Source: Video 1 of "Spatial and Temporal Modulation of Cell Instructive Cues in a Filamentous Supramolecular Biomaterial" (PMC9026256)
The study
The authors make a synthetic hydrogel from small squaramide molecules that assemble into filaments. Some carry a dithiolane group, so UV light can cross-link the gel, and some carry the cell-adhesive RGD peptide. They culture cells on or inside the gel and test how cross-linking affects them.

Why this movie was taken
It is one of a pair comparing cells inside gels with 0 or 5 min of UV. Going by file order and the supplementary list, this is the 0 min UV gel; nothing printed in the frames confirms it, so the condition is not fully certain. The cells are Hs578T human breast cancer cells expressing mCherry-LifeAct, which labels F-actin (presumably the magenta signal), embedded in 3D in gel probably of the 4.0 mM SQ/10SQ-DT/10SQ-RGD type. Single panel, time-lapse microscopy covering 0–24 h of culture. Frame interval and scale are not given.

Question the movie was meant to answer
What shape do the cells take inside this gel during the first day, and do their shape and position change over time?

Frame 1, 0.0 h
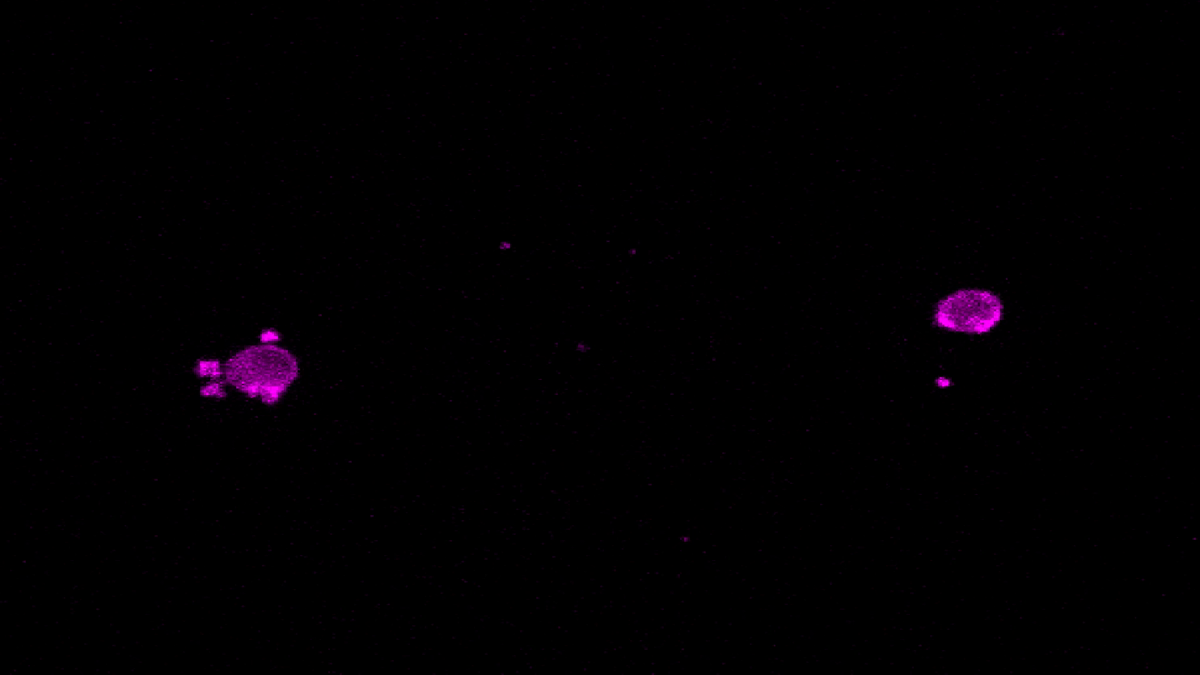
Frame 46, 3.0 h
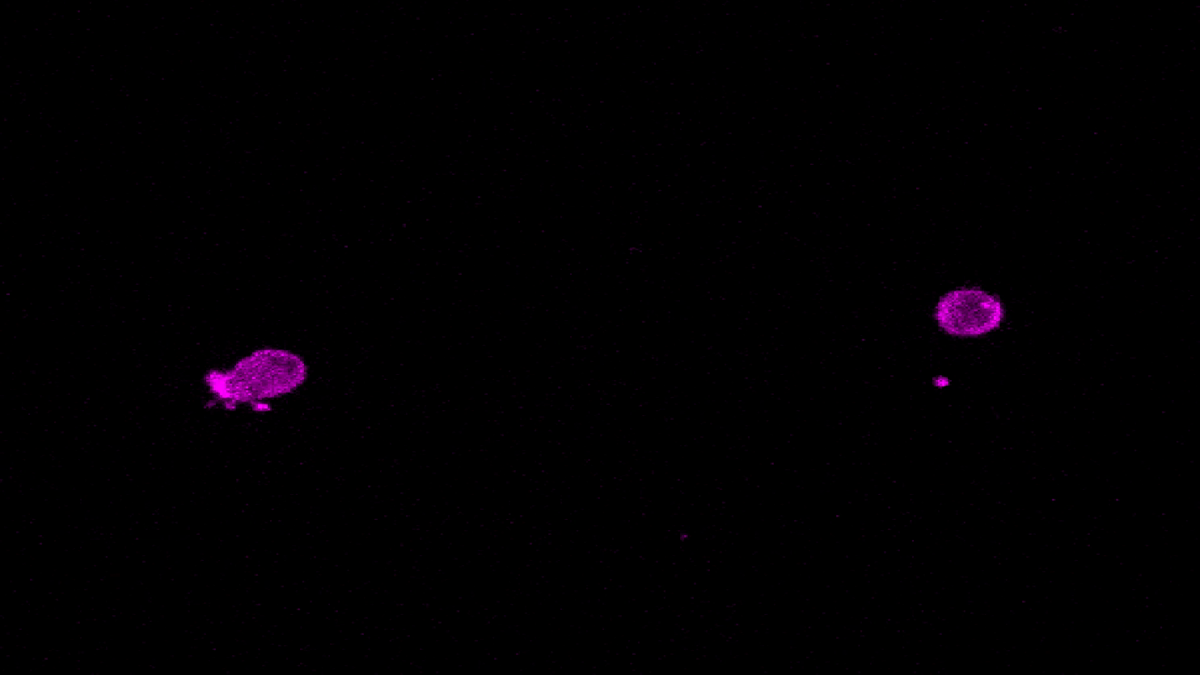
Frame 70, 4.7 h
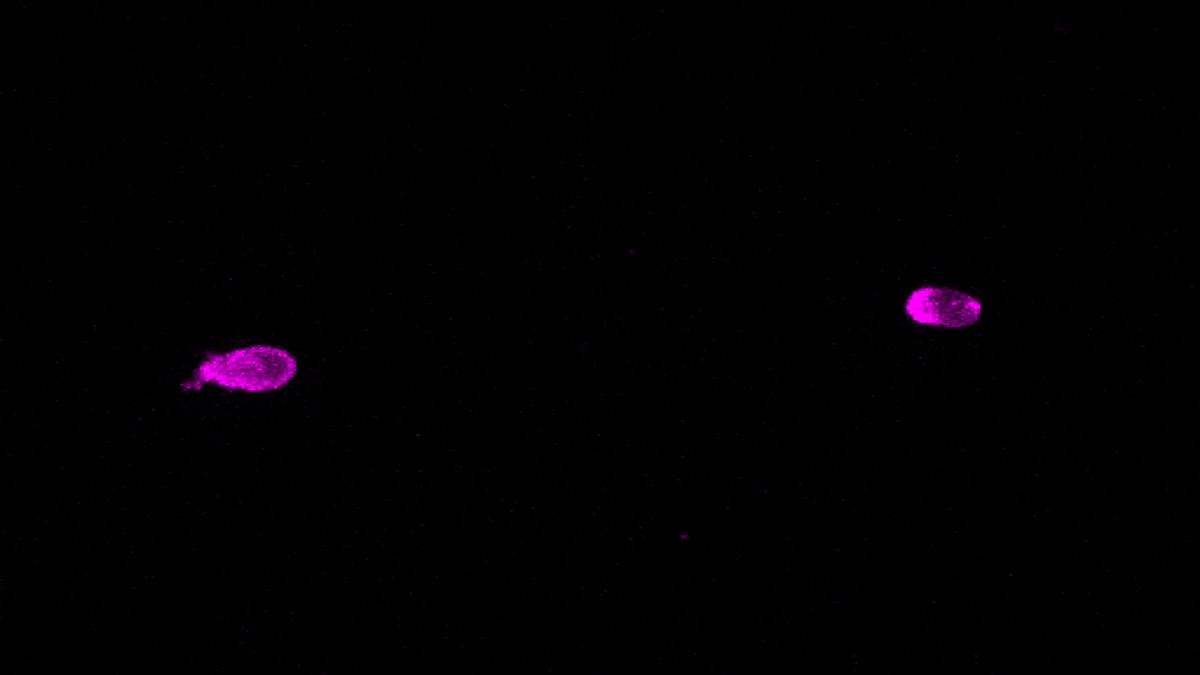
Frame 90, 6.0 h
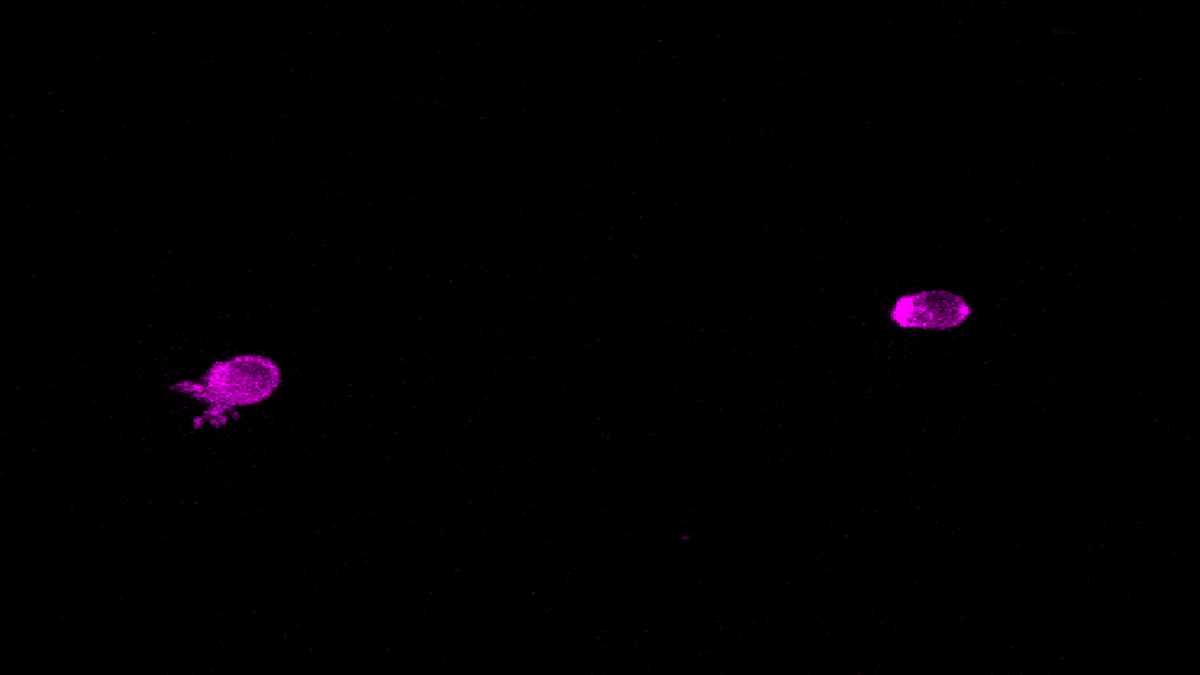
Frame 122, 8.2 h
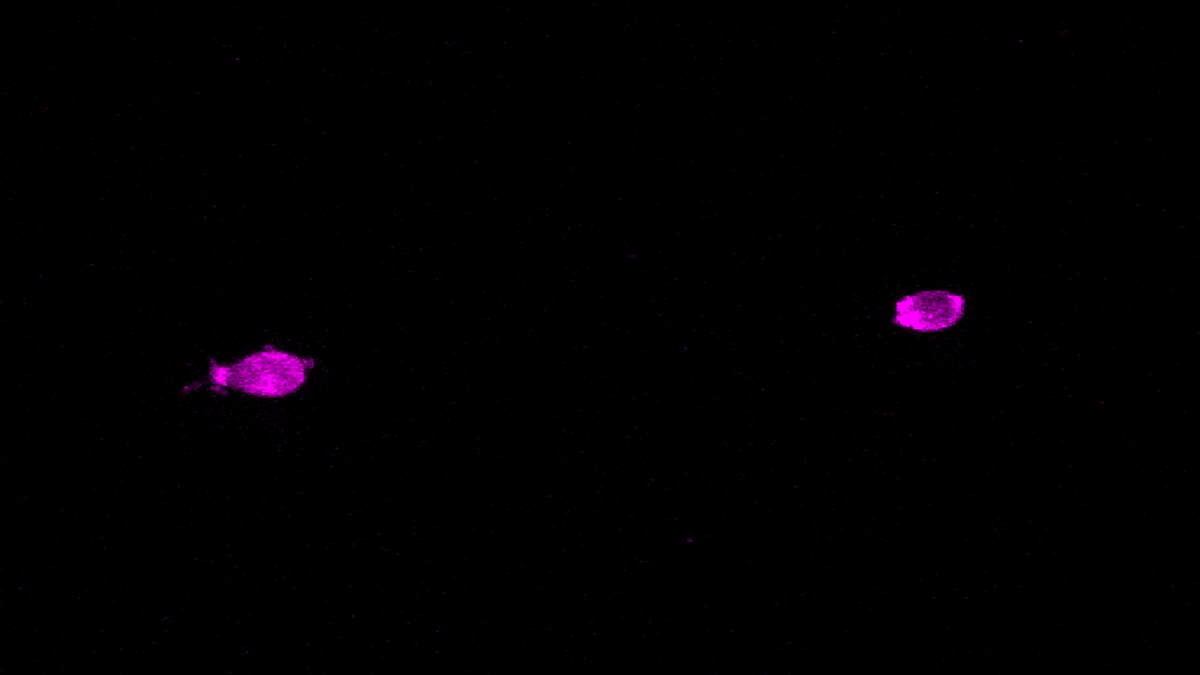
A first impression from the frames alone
Protrusions reach about the same limit for nearly 12 h, then one breaks through and extension becomes fast. Seen: fingers, knobs and necks at this pole grow and withdraw many times between 0 and 11.6 h, but the furthest tips repeatedly end within a small fraction of a body length of one another, even though the body shifts and reverses. After about 12 h a dense lobe passes this limit, and between 13.6 and 16 h the front advances by more than a body length. The limit lies close to where the stalk and waist later sit. Inference: repeated pushing and pulling may gradually loosen noncovalent filaments (fatigue-like plastic yielding) or matrix nearby until a path opens. Slow strengthening of adhesion or a change in cell state would also give a late switch.

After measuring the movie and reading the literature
A cell probes for hours, then breaks out
One cancer cell in a soft synthetic gel pushed out and pulled back short protrusions for about 11.5 hours without net advance, then sent out a thick actin-rich lobe and moved off, but the movie cannot show why and gives no sign of a special fixed limit.

The tests that could show cause cannot be run: the gel is invisible, there are no beads, no inhibitors, and only four cells in the two 0-24 h movies. The one testable sign of a special limit, tips piling up at or clustering on a line more than chance, failed in both stalling cells (0 of 2).

What is real is the timeline. In 1 of 2 cells here the leftmost tip wanders between x = 165 and 208 for 11.5 h, with a body about 100 px long, then advances at about 42 px/h, with a fitted break at 11.6 h. From 13.6 to 15.9 h it gains one body length. Repeated frames were removed.

Eight extension peaks do end within 19 px of one another, tighter than random pairing of body position and protrusion length. But independence of tip and body would give that too, and an autocorrelated random trace produces equally tight peaks (p = 0.36). Relative to the cell, reach was not constant: 70-86 px in hours 0-5, 97-106 px in hours 8-11. The body had shifted away, which hid the lengthening.

The cell itself changes before leaving. It nearly rounds up near 7 h, then protrudes at both poles. Near 12 h a dense lobe on a neck replaces the thin fingers and crosses the old record. The steepest rear loss, at 13.0-13.6 h, accompanies the fastest advance. It follows the first crossing, so it may explain speed but not breakthrough. I infer a change in polarity and protrusion type at about 50%. Gradual plastic opening stays close behind at about 35%: reach rises over 11.5 h, though not over the first 6 h.

In the 5 min UV movie, 1 of 2 cells also stalls and then extends one long process, clearly from about 14.8 h. The other cell in each movie stays compact throughout. A late switch is thus seen in one cell of each gel, too few to compare gels.

The paper says protrusions come first and channels later, and credits plasticity; in what I opened it gives end-point shapes and 24-72 h trajectories but no tip trace or stall time. Wisdom et al. already reported oscillating protrusions that lengthen and widen before migration in plastic matrices, and proposed staged pore widening. What is left as new is one timed example. Beads, many tip traces in both gels, and myosin or protease inhibitors would decide.

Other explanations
1. Cumulative plastic opening of the gel by repeated protrusion (about 35%, possibly together with the best account). For: gel 48% plastic before UV; cavities imaged in Fig. S28; the mode is documented in plastic IPNs; reach rises over 0-11.5 h (rho 0.44, nominal p 0.0007, not corrected for autocorrelation). Against: no rise over the first 6 h (rho -0.25, p = 0.19); a similar switch in one cell of the UV gel, whose plasticity is reported as 13% (after 3 min UV by the rheology passage). Untested: gel deformation.
2. A discrete barrier at x about 165-170 that fails by fatigue (about 5%). For: shuffle test. Against: no pile-up; AR(1) reproduces the clustering in both cells (p = 0.36 and 0.73); tips differ in y and direction.
3. Recovery after trypsin and encapsulation, or slow adhesion build-up (about 10% as the sole cause). For: both switches fall at about 12-15 h. Against: the other 2 of 4 cells stay compact, with reach at most 2.3-2.4 inscribed radii, while the two extending cells reach 5.4 and 7.2.
4. Artefact (under 5%): drift, threshold, repeated frames. Thresholds and removal of duplicates do not change the result. The movie is probably a maximum z-projection, so protrusion in z is hidden.

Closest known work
Nearest: PMC6175826 (Wisdom 2018, opened in passages). MDA-MB-231 LifeAct cells in high-plasticity IPNs show protrusion and retraction cycles before migrating; protrusions 'typically lengthened and widened leading up to cell migration', read as pores widened in stages with accumulated deformation; beads and labelled gel show lasting channels. Same: sequence, actin label, plastic matrix, proposed mechanism. Left as new: only the measured 11.5 h stall and break in one Hs578T cell in a squaramide-RGD gel, and a similar switch in one cell of the UV gel.
PMC8786978 (opened in passages): model of repeated invadopodium elongation and retraction.
PMC9523704 (opened in passages): stepwise protrusion forces over seconds to minutes, not a many-hour stall.
PMC9395190 and PMC6863396 (not opened, listings): competing front and back dynamics, and rear retraction, in 3D migration.

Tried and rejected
A first tracking script gave no output. An opening-based body mask switched between body and lobe; it was replaced by a distance-transform core, unreliable after about 15 h. Two drift checks used wrong coordinates or picked up cell protrusions; the third is usable only for end positions. The shuffle test (p about 0.01) was not taken as evidence for a barrier, since mere independence of tip and body also gives a low p; skewness and AR(1) tests did not support a barrier in either cell. An ordering of rear loss before breakout was not supported: fitted breaks are 11.9 h (rear) and 11.6 h (front). Intensity was not used, as the display is partly saturated.

